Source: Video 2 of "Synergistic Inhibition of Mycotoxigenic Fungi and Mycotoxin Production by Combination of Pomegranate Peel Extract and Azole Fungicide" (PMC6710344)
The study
The authors treat mycotoxin-producing fungi, mainly Aspergillus flavus and Fusarium proliferatum, with pomegranate peel extract (PPE), the azole fungicide prochloraz (PRZ), or both, and measure growth, sterols and toxin production.

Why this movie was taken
It is the live-imaging comparison for F. proliferatum (NRRL 31866), started from conidia in 24-well plates at 28°C. Four panels, labelled in the frames: top left, untreated control; top right, PPE 2500 µg/ml; bottom left, PRZ 0.125 µg/ml; bottom right, PPE 2500 µg/ml + PRZ 0.125 µg/ml. Each dose is below the concentration that stops visible growth when used alone. Bright-field illumination, 10× objective, no fluorescent marker described; the fungus appears bright on a dark background. Images every 30 min for about 24 h; the green clock in each panel ends near 23:30 (h:min). Each panel has a green scale bar, with a label too small to read reliably.

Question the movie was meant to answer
How do the conidia and hyphae develop over a day in each condition, and do the four conditions differ in timing, amount or form of growth?

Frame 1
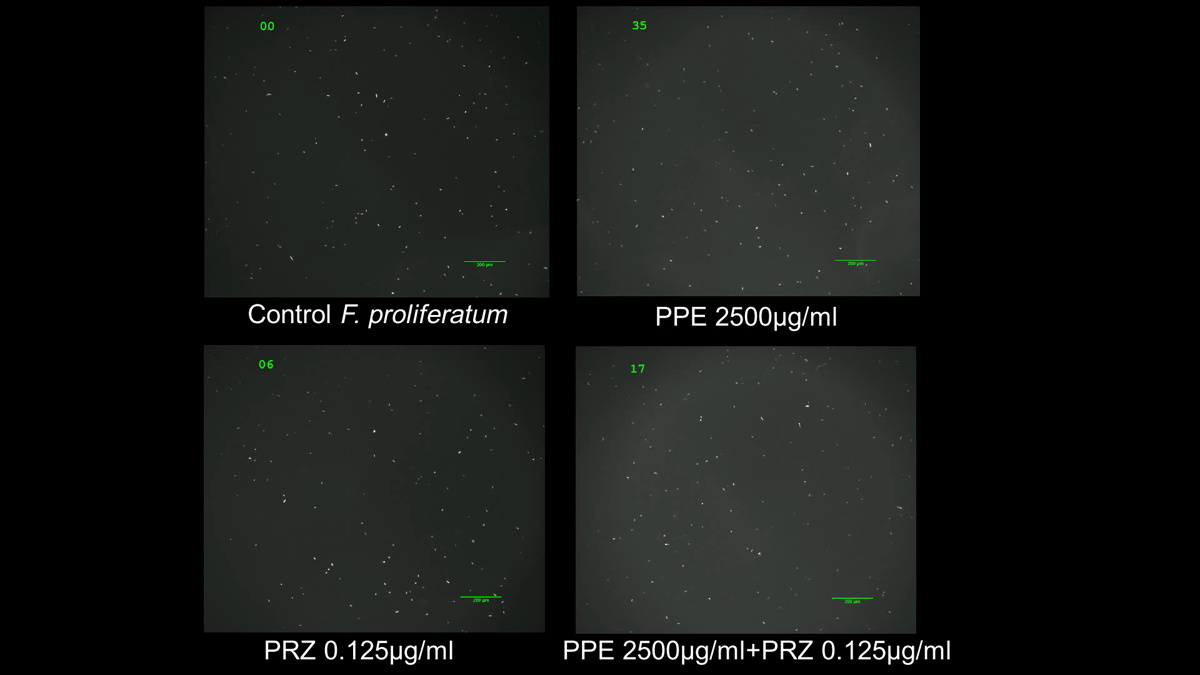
The system is a population of *Fusarium proliferatum* conidia, the asexual spores from which each new mycelium starts. In nutrient medium a conidium normally takes up water, resumes metabolism, swells, and then fixes a growth axis and pushes out a germ tube. Secretory vesicles feed wall and membrane to the tip, so the tube lengthens into a hypha that branches and eventually meshes with its neighbours.

The treatments press on this programme. Prochloraz inhibits CYP51, the sterol 14α-demethylase needed to make ergosterol, which growing tips require for new membrane. Spores carry some ergosterol, so an azole may hinder elongation more than first emergence. Pomegranate peel extract is rich in polyphenols such as ellagitannins, which can bind proteins and chelate metals; its target here is less certain. The combination asks whether two individually tolerated stresses together stall development.

At this starting point, all four populations are still ungerminated: conidia lie scattered as separate dots or short rods, with no germ tubes resolved. The few longer or brighter bodies are probably touching spores or larger conidia. Spore density is broadly similar across the wells, so later differences should mostly reflect germination and growth. Unlabelled spores look alike whether viable or dead, so only outgrowth will show which are alive.

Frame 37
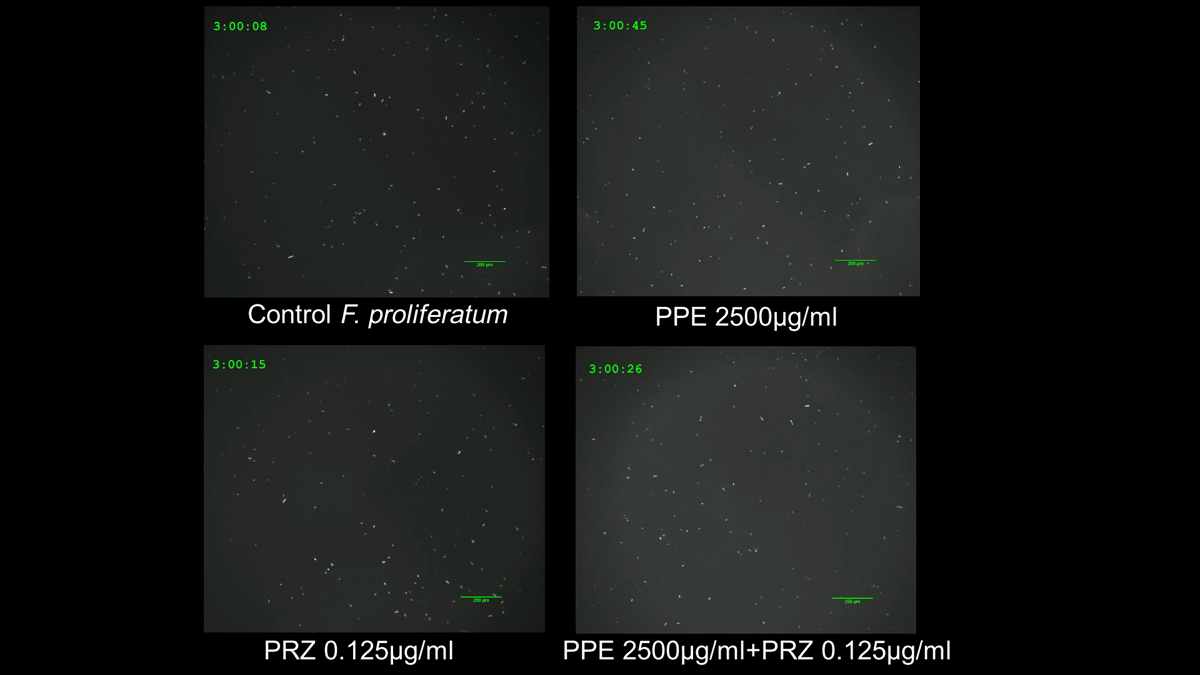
The conidia are still in the lag before outgrowth in all four wells. After three hours they remain separate dots and short rods with no resolvable germ tubes, in the untreated control as well as in the treated wells. The absence of growth under PPE, prochloraz or both therefore cannot yet be read as inhibition.

Fusarium conidia in nutrient medium commonly need several hours to emerge. During that time they hydrate, restart respiration and protein synthesis, and begin isotropic wall expansion. The spores here are probably doing this, but swelling of a micrometre or so would be lost at this magnification.

Most spores hold their places, so they have largely settled. A few loose ones turn or shift, including a rod in the combination well that repeatedly changes orientation without steadily lengthening. That fits passive motion of a weakly attached spore, since F. proliferatum conidia have no motility machinery.

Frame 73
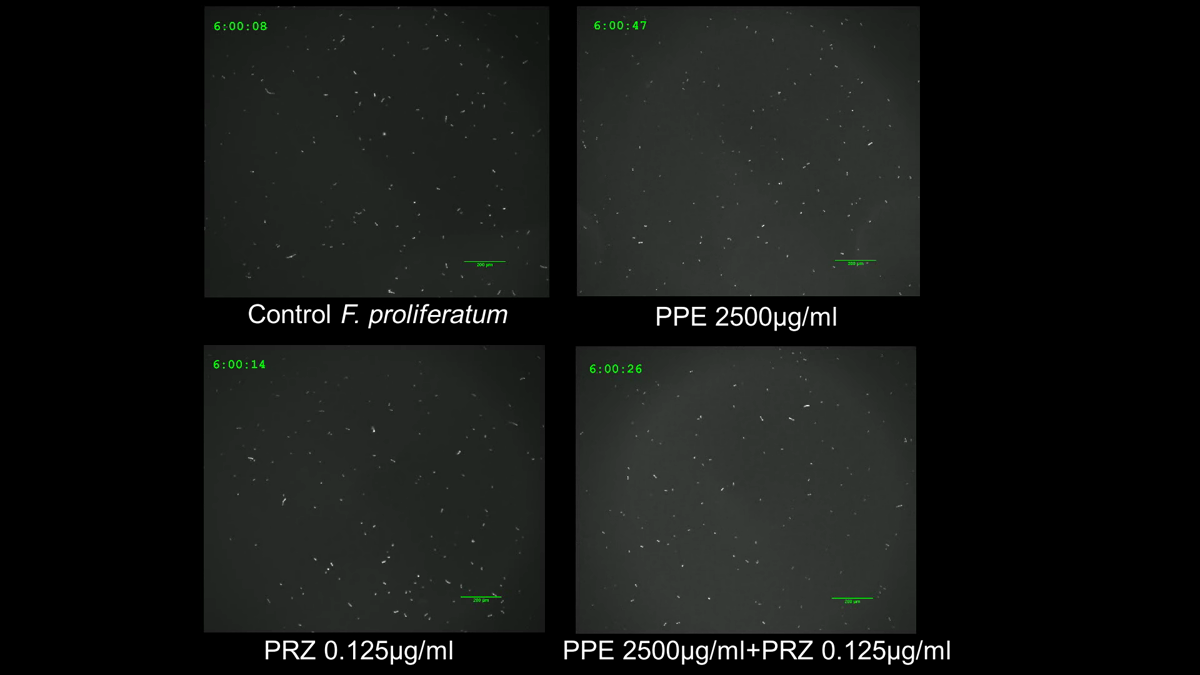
The first untreated conidia are breaking dormancy visibly: by six hours several have become longer, slightly bent threads instead of short rods, most clearly toward the end of this interval. They hold their places while lengthening, so this fits germ-tube emergence better than drifting or turning. Underneath, a conidium has probably fixed a polarity site, where Rho-family GTPases and actin direct wall-building vesicles to one spot. Most neighbours remain short, so germination is not synchronous.

Prochloraz-treated conidia emerge on the same schedule: roughly one in six is now clearly lengthened (over 25 µm) in either well, although the very longest threads are in the control. That agrees with stored ergosterol supporting initial emergence while CYP51 is inhibited, but incomplete inhibition at this low dose would look the same.

Conidia in PPE, alone or with prochloraz, remain mostly dots and rods without convincing outgrowth. With both the control and prochloraz alone now germinating, this begins to suggest that the extract delays emergence, perhaps by binding proteins or withholding metals. The difference is still small, and these spores may be slowed, arrested or dead.

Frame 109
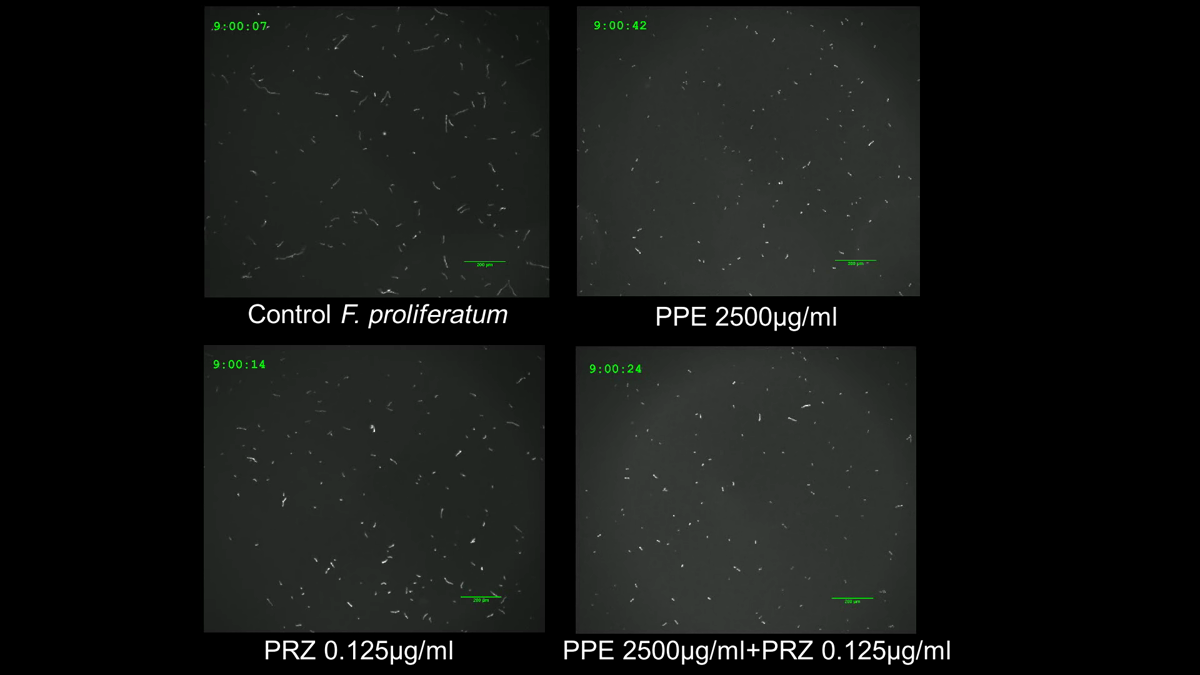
Untreated germlings have moved from emergence into sustained polar growth. Between six and nine hours the typical germling about doubles in length and the leading fifth become threads over 50 µm, still anchored where the spores settled. Total hyphal length nearly doubles every 90 minutes, the exponential start reported for *Fusarium fujikuroi* germlings (PMC5766585) and expected when a longer tube can supply more wall and membrane vesicles to its tip. Some spores still lag, and the threads have not yet formed a network.

Prochloraz-treated conidia keep emerging, with over two in five now lengthened against just over half in the control, but they make shorter, slightly stouter threads and about half the total length. Emergence thus survives while elongation is restrained, probably because growing tips need newly made ergosterol once stored sterol is diluted, or because unfinished sterols disturb their membranes.

Under PPE, alone or with prochloraz, most conidia remain dots and rods, yet a minority, roughly one in ten to one in five, have begun to lengthen. This looks like delayed emergence more than a complete block. The combination is not behind PPE alone at this stage.

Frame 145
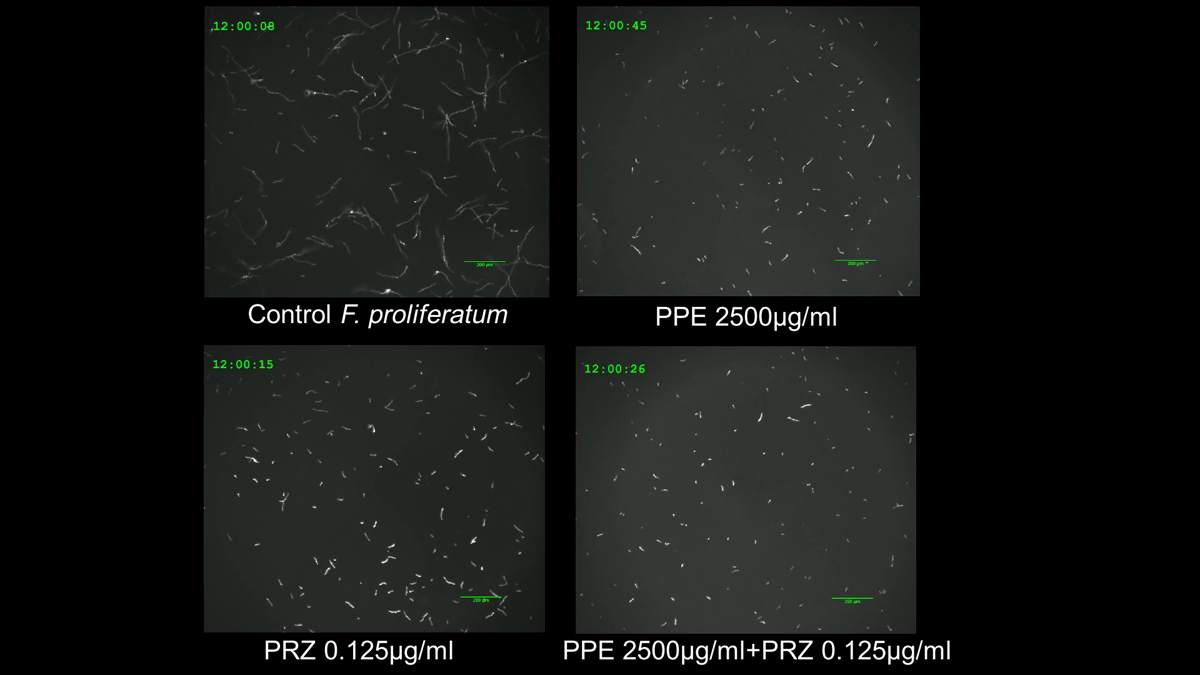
Untreated germlings are becoming a young mycelium: nearly all lengthen steadily from 9 to 12 hours, total length about triples, and the longest now reach and cross their neighbours. Some threads fork, probably by lateral branching, which adds growing tips and so speeds biomass gain, although crossings of separate germlings can look the same here. Some ends blur, as if hyphae are growing out of the focal plane.

PPE-treated conidia are now lengthening too. The proportion visibly grown out climbs from about one in ten at nine hours to nearly half by noon, as short, slender threads resembling the control about four hours earlier. For these spores the extract therefore delayed outgrowth rather than killing them; perhaps they adapt to, or partly neutralise, its polyphenols.

Prochloraz-treated germlings also keep growing and nearly double their total length, so they remain ahead of the PPE germlings. Against the control they fall behind: they are stouter and their tips advance at about half the control's speed or less, consistent with a membrane supply limited by CYP51 inhibition. With both agents, outgrowth rises more slowly, to about a third of the spores, so the combination is beginning to separate from PPE alone. Prochloraz may be restraining the escape that PPE by itself permits.

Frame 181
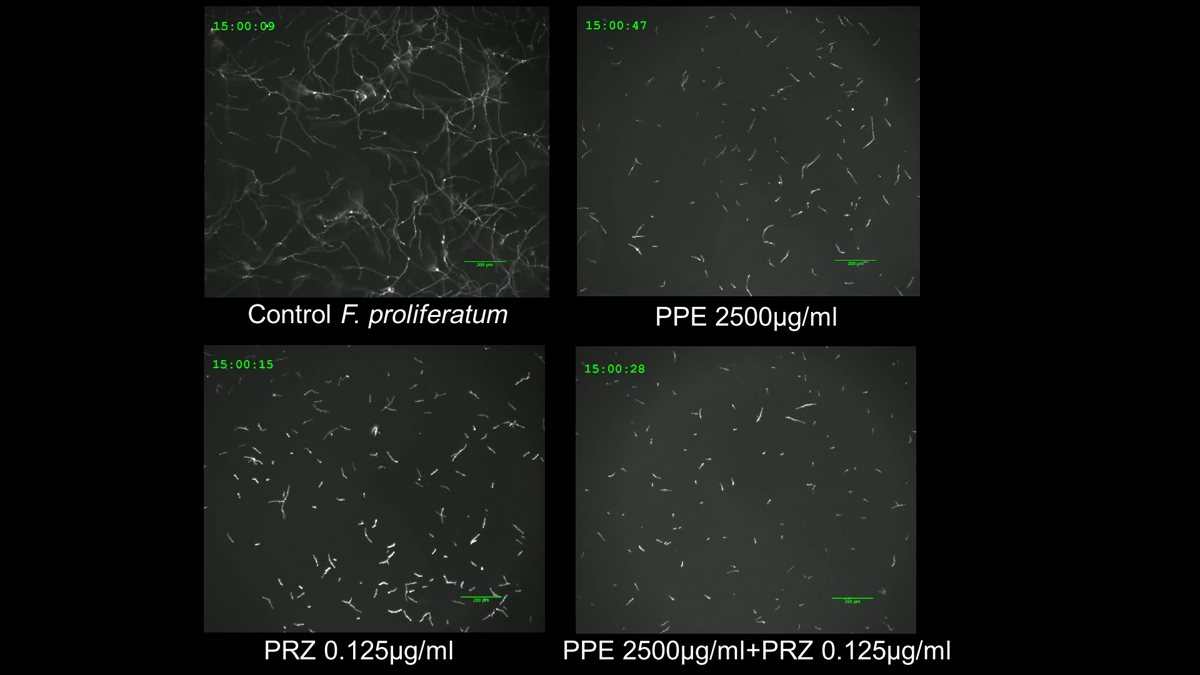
The untreated fungus has passed from separate germlings to an interconnected-looking mycelium. Its hyphae keep extending and add side branches, so by 15 hours they cross most of the gaps that were open at 12. Each new branch is another growing tip, which would explain why filling accelerates. Some contacts may be true fusions (anastomoses), but crossings look the same here. The haze probably marks hyphae rising out of focus.

PPE-treated germlings continue their escape as slender, mostly unbranched threads, several now clearly longer. Their form is normal, but their total length doubles only about every 2.7 hours, against under two for the control at the same stage, so they have slipped to more than five hours behind. PPE therefore seems to slow growth as well as delay it.

Prochloraz-treated germlings also advance, but differently: they stay short and thick, and some put out stubby arms, including three-armed ones. Slowed tips may be losing dominance over branching, since vesicles that a sterol-poor apex cannot use could support new sites.

With both agents, most spores have now begun to lengthen, about two thirds against one third at 12 hours, but the threads stay shorter than under either agent alone. The pair restrains elongation more than it prevents escape.

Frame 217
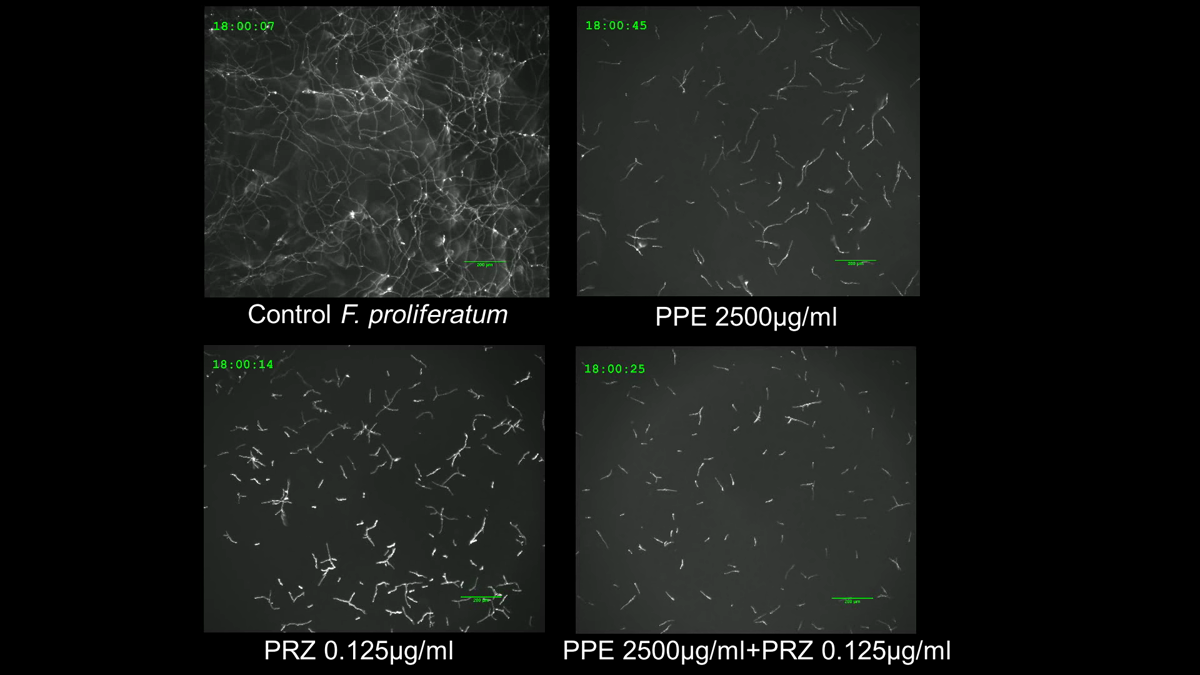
The untreated mycelium is now consolidating. Hyphae extend across the last large clearing by about 16:30, and thereafter new threads mostly thicken the existing mesh. With many tips growing at once, biomass rises fast even if each tip keeps its speed. The deepening haze suggests growth into the medium above, so this plane underestimates the total.

PPE-treated germlings lengthen steadily, and some now fork or reach neighbours. Their slender form and total length resemble the control at about 11:30, a lag of roughly 6.5 hours. The lag keeps widening, so the shape of growth is near normal but its pace is not.

Prochloraz-treated germlings add arms as well as length: several are now star-shaped or knobbly clusters. Their forks roughly triple over these three hours and total length nearly doubles. At a hyphal length close to that of the PPE germlings they carry about twice as many forks, which fits weakened apical dominance when the membrane is short of normal sterol.

With both agents, nearly all germlings are now short threads, typically about 50 µm, and a few gain side arms, yet they trail either single treatment. The combined stress therefore slows outgrowth strongly without killing most spores.

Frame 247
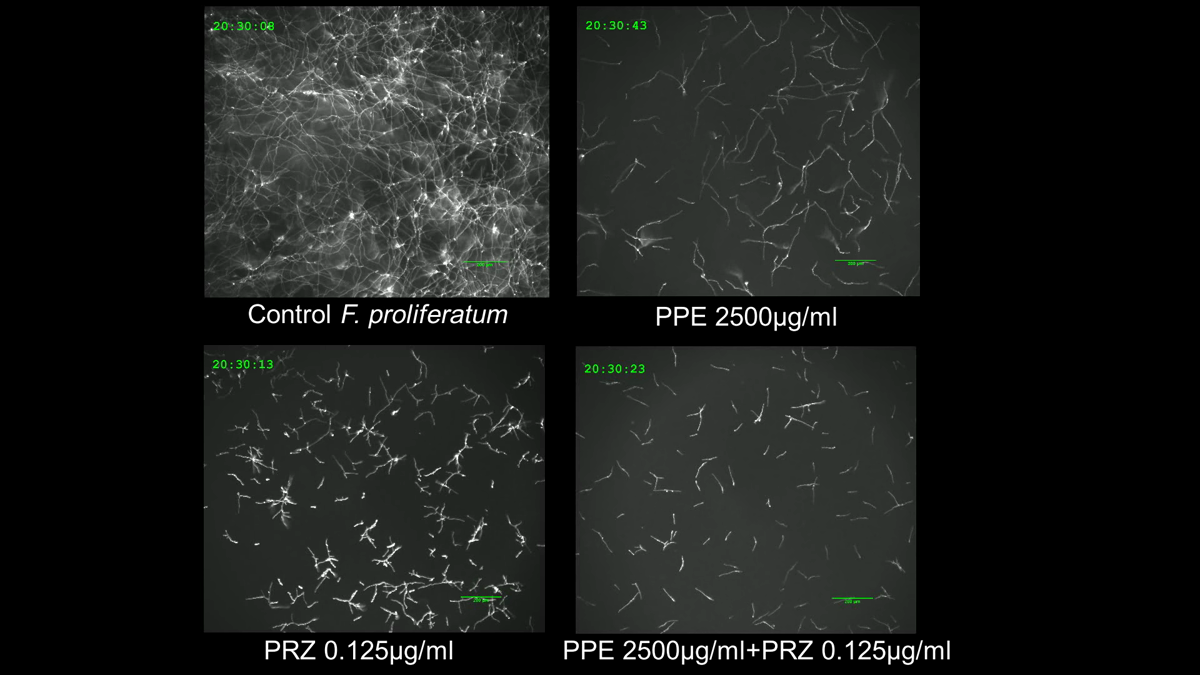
The control mycelium is filling in rather than spreading: hyphae thread through the remaining gaps, and the mesh becomes steadily denser and hazier. Bright knots intensify where many hyphae overlap. Local branching or fusion could contribute, but this view cannot separate them.

PPE-treated germlings now have the fastest tips among the treated wells. Many become long, slender threads that approach or cross neighbours, and some blur upward out of focus. Late in the interval their tips advance about 25 µm per hour, close to the control's tips around 12 hours and roughly one and a half times the prochloraz tips.

Prochloraz-treated germlings reach a similar total length by another route: slower tips, but far more of them. Forks more than double, clusters become bushier, and some now meet their neighbours. Some rods scarcely change, showing uneven sensitivity or viability.

With both agents, germlings grow to about 80 µm on average with few arms. Their total length rises by roughly 60%, the same proportion as under either agent alone, so they stay behind without falling relatively further back. They lack both PPE's fast tips and prochloraz's bushiness. Perhaps PPE slows general biosynthesis while sterol shortage limits the tips, but whether this exceeds additive inhibition needs dose measurements.

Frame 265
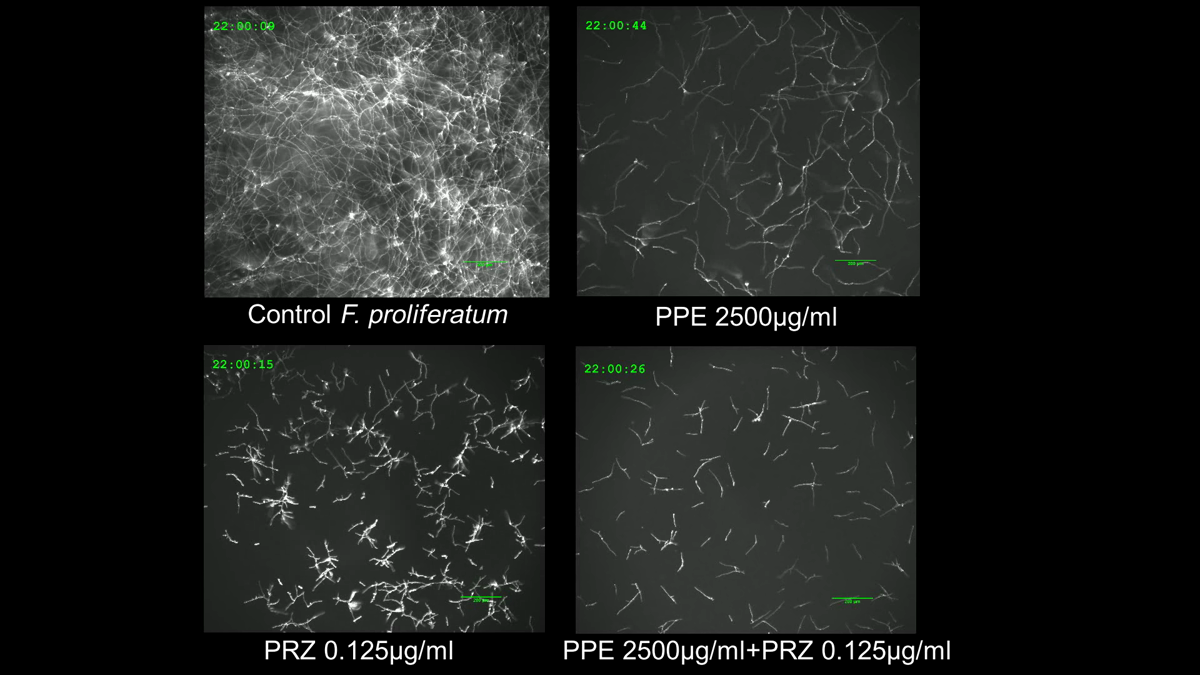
PPE-treated germlings are now linking up into an open, patchy mesh. Their slender tips keep extending over these 90 minutes, and many threads cross neighbours where germlings are dense, while sparser areas stay open. By total hyphal length they now trail the control by about 8 hours, twice the lag at their emergence, so PPE slows extension or branching as well as delaying the start.

The untreated mycelium only thickens, its haze brightening as out-of-focus hyphae accumulate, so this view can no longer track individual tips.

Prochloraz-treated clusters keep growing at a comparable pace: total hyphal length rises by nearly a third, forks by about half, and neighbouring clusters begin to merge into chains. Growth goes into many short arms, consistent with tips still limited by disturbed sterol supply. Several isolated rods remain unchanged, perhaps arrested or dead.

With both agents, germlings lengthen by a similar proportion, to about 100 µm on average, yet most stay separate and sparsely branched. The combination restrains this population by keeping it small and late, not by stopping it.

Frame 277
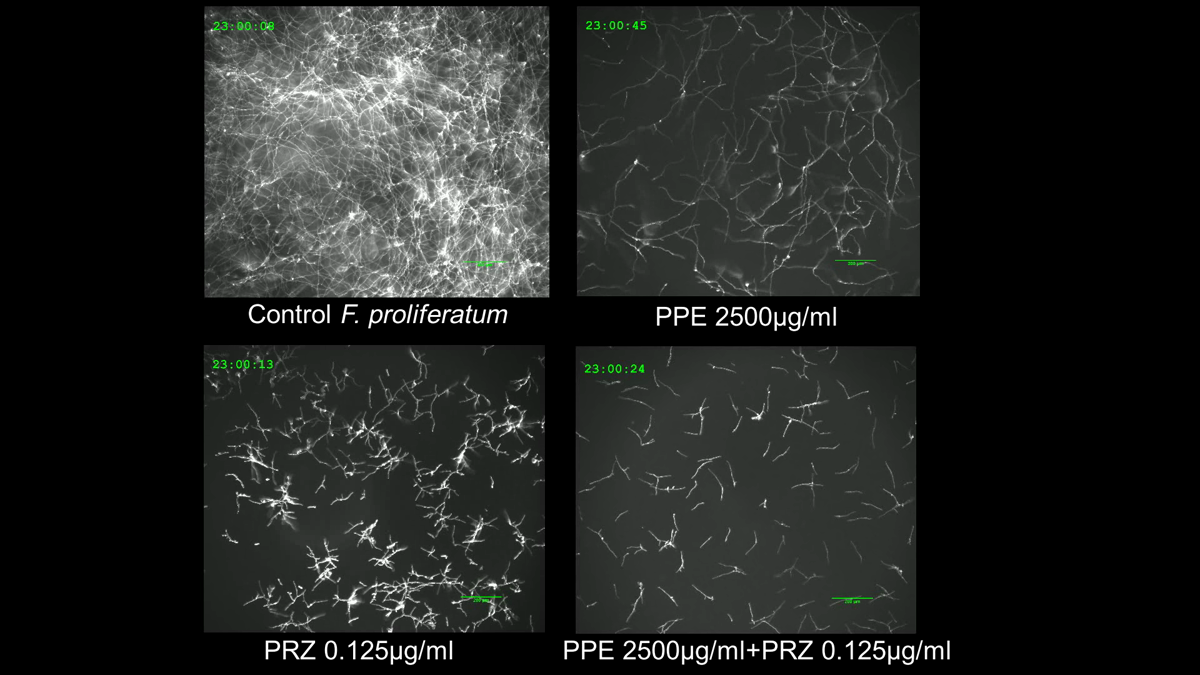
PPE-treated hyphae remain the fastest explorers. Over this hour their slender tips push further into open ground at about 25 µm per hour, more threads cross, and new blurred strands show growth continuing out of the focal plane. The tips evidently still receive enough wall and membrane material for polar extension, although cover is far short of the control's.

The untreated mycelium mainly gains brightness and haze, as expected from hyphae stacking up in a space already filled.

Prochloraz-treated clusters also keep growing: their many arms advance more slowly, nearer 18 µm per hour, but together they add about a fifth to total length, as much in proportion as under PPE. More clusters touch, so the bushy form persists while the gaps between neighbours shrink. Several isolated rods stay unchanged.

With both agents, germlings gain a similar fraction in length but still seldom meet. At matched total length they fork about as often as younger PPE germlings and clearly less than the prochloraz clusters, so PPE seems to suppress or postpone the extra branching that prochloraz alone provokes. Nearly all have grown out, so the combination acts here mainly by delaying and slowing growth rather than by preventing germination.

